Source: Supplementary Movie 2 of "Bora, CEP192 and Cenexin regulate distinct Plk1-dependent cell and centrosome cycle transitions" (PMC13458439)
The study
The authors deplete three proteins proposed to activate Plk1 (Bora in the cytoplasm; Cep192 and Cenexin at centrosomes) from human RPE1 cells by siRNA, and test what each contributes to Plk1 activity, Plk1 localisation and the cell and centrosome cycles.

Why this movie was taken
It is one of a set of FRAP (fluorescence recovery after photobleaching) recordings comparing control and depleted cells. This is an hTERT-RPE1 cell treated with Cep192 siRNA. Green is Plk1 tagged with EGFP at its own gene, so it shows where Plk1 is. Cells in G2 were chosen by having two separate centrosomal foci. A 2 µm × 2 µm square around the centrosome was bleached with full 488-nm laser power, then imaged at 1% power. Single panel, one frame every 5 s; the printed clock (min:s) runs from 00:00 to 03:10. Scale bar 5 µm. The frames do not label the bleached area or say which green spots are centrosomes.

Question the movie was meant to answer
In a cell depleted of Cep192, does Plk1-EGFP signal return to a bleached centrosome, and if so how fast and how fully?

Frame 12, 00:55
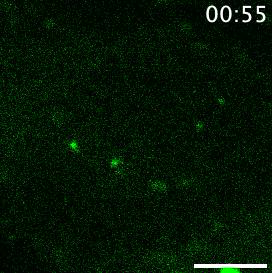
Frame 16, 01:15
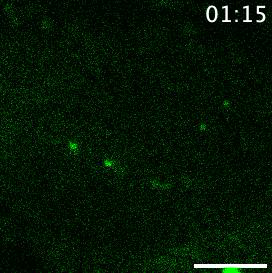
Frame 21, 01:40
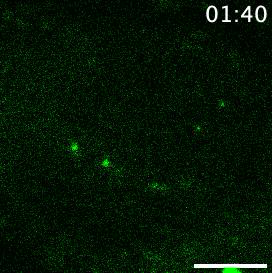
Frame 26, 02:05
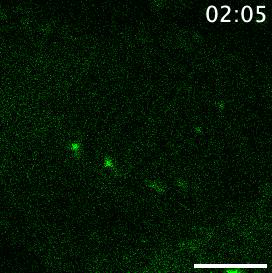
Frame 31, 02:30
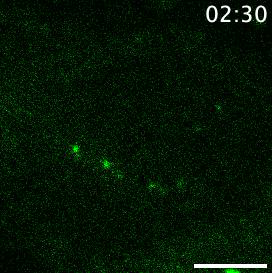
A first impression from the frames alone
Presumed G2 centrosomes draw together, with the farther one doing nearly all the travelling. Seen: the projected gap falls from about 3.6 to about 2.05 µm. It falls mostly at 00:45-01:55, then in smaller steps to 03:10, with Plk1 staying on both foci. Against the distant weak sites, which move together the opposite way, the farther focus travels about 1.5 µm and its partner only about 0.3 µm. Established: G2 centrosomes are generally pushed apart by Eg5, and Plk1 promotes their separation. Inference: inward force (dynein, actin or residual linker) may exceed Eg5 pushing at one centrosome, possibly because its attachment is weaker. Reduced Plk1 or Aurora A signalling after Cep192 siRNA could contribute, but one cell cannot show this. Tilting of the axis in depth is the main alternative.

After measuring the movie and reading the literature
Two centrosomes drift closer before division
In one Cep192-depleted human cell, the two centrosomes (as they appear to be) drift about 1.5 µm closer in three minutes; a smaller approach also occurs in 1 of 2 control cells, and such back-and-forth movement is already known.

The tests that would settle the cause cannot be run: there is one siCep192 cell, no unbleached cell, no depth information, no centriole marker and no motor perturbation. What follows is limited to projected movement.

The two bright, bleached foci in this cell come closer. The gap falls from 3.59 µm before bleaching to 2.14 µm in the last seven frames, with noise near 0.07 µm. It is not a steady glide: after reaching about 2.4 µm it partly reopens, then closes again. Distances among the unbleached weak sites, which I take to be kinetochores of one nucleus (inference), barely change, so drift and scaling are excluded.

The claim that one centrosome does nearly all the travelling needs narrowing. Relative to the weak sites the far focus moves 1.4-1.6 µm and its partner 0.06-0.22 µm. But the sites themselves shift by half a micrometre or more and rotate. In the image frame the split is 0.92 against 0.60 µm, and both contribute during the main closing phase in either frame.

Tilt is a weak rival. In one plane the required 2.9 µm height difference should dim the foci severely, but their peaks hold or rise and they do not widen. A single plane is assumed, not stated, and a weak brightness trend leaves room for a small tilt.

Of four other measurable FRAP movies, one shows net approach: the DMSO control, by 0.38 µm. The siCenexin cell returns only to its starting gap, the siControl cell is flat, and the doubly depleted cell opens by 0.17 µm. Approach therefore does not require Cep192 loss and does not always follow bleaching. But no control matches the size of this movement, and one cell per condition cannot show whether Cep192 matters.

The source paper prints this cell in Fig. 2D, with the foci visibly nearer at 03:00, and neither measures nor mentions it.

The nearest published relative is RPE1 lacking the linker protein C-Nap1, whose centrosomes move back and forth around 2 µm and rarely exceed 3.5 µm. Transient splitting and rejoining is known in several lines including RPE, and separated late-G2 U2OS centrosomes reverse, asymmetrically, when Eg5 is blocked. KIFC3 is a described inward motor in late G2.

I read this as an ordinary fluctuation in spacing, about 70% likely. The observation is real; its cause is untested.

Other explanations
1) Tilt in depth at constant 3D distance: about 10% as the whole cause. It needs a final height difference of 2.9 µm. In a single plane that would leave each focus 0-19% of its brightness for assumed axial sigma 0.4-0.8 µm, even if split evenly. Observed late/mid peak ratio is 1.02 (0.94-1.11) and 1.21 (1.12-1.29), with width not growing (0.96, 0.91). Limits: a single plane is assumed; Methods and Reporting Summary passages do not settle it. The A/B brightness ratio falls from 1.22 to 1.10 and tends to follow the gap (r 0.30, p 0.095), so a small tilt is not excluded.
2) Cep192 loss causes or enlarges the approach: about 8%. For: largest movement is in the siCep192 cell; smaller G2 PCM after siCep192 in the paper (Fig. 7). Against: DMSO cell also closes; siCep192+siCenexin cell opens. One cell each cannot test it.
3) Bleaching or its light provokes the movement: about 7%. For: closing follows the bleach by some 25-35 s here and in Movie 5; in Movie 3 the gap widens right after bleaching. Against: siControl stays flat although bleached. No unbleached movie exists among the FRAP files.
4) Nuclear movement exaggerating the one-sidedness: likely for a large part of the asymmetry (1.41 v 0.06 becomes 0.92 v 0.60 µm); it cannot change the gap.
5) Tracking error, drift, repeated frames: below 2%.

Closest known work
Nearest: PMC4441491 (opened in passages). Same: RPE1, two centrosomes moving back and forth around 2 µm, rarely beyond 3.5 µm. Differs: C-Nap1 knockout with PACT marker; wild type stayed at 0.5-1.0 µm; spacing kept by microtubules, not dynein or actin.
PMC7262599 (opened in passages). Same: late-G2 separated centrosomes reverse and approach, one moving much further, not correlated with age. Differs: U2OS, Cdk1-arrested, triggered by the Eg5 inhibitor STLC, from about 10 µm.
PMC5918241 (opened in passages): transient interphase splitting and rejoining in Cal51, HeLa, RPE and U2OS, in 3D. Differs: sampled every 8-24 min, not selected as G2.
PMC9597181 (review, opened in passages): KIFC3 pulls centrosomes together and counteracts Eg5 in late G2.
PMC10140047 (opened in passages): Plk1-BICD2-dynein in G2 tethering; different question.
PMC8064503, PMC4490568, PMC9595518, PMC11574021: openings only.
Left as new: only that one Plk1-EGFP, Cep192-depleted RPE1 cell does this within 3 min without Eg5 inhibition.

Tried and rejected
Drift and scaling (weak-site distances nearly constant); defocus (width and brightness stable); duplicate frames (none); strictly one-sided motion (frame-dependent); Cep192 as a requirement (DMSO cell closes). My own first reading of Movie 3 as a repeat is withdrawn: its fall only undoes a rise. In Movie 3 the weak sites move in different directions, so its weak-site-frame values were discarded. Fits of spot B2 jumped onto focus B and were discarded. Movie 6 spots fuse and were not tracked.

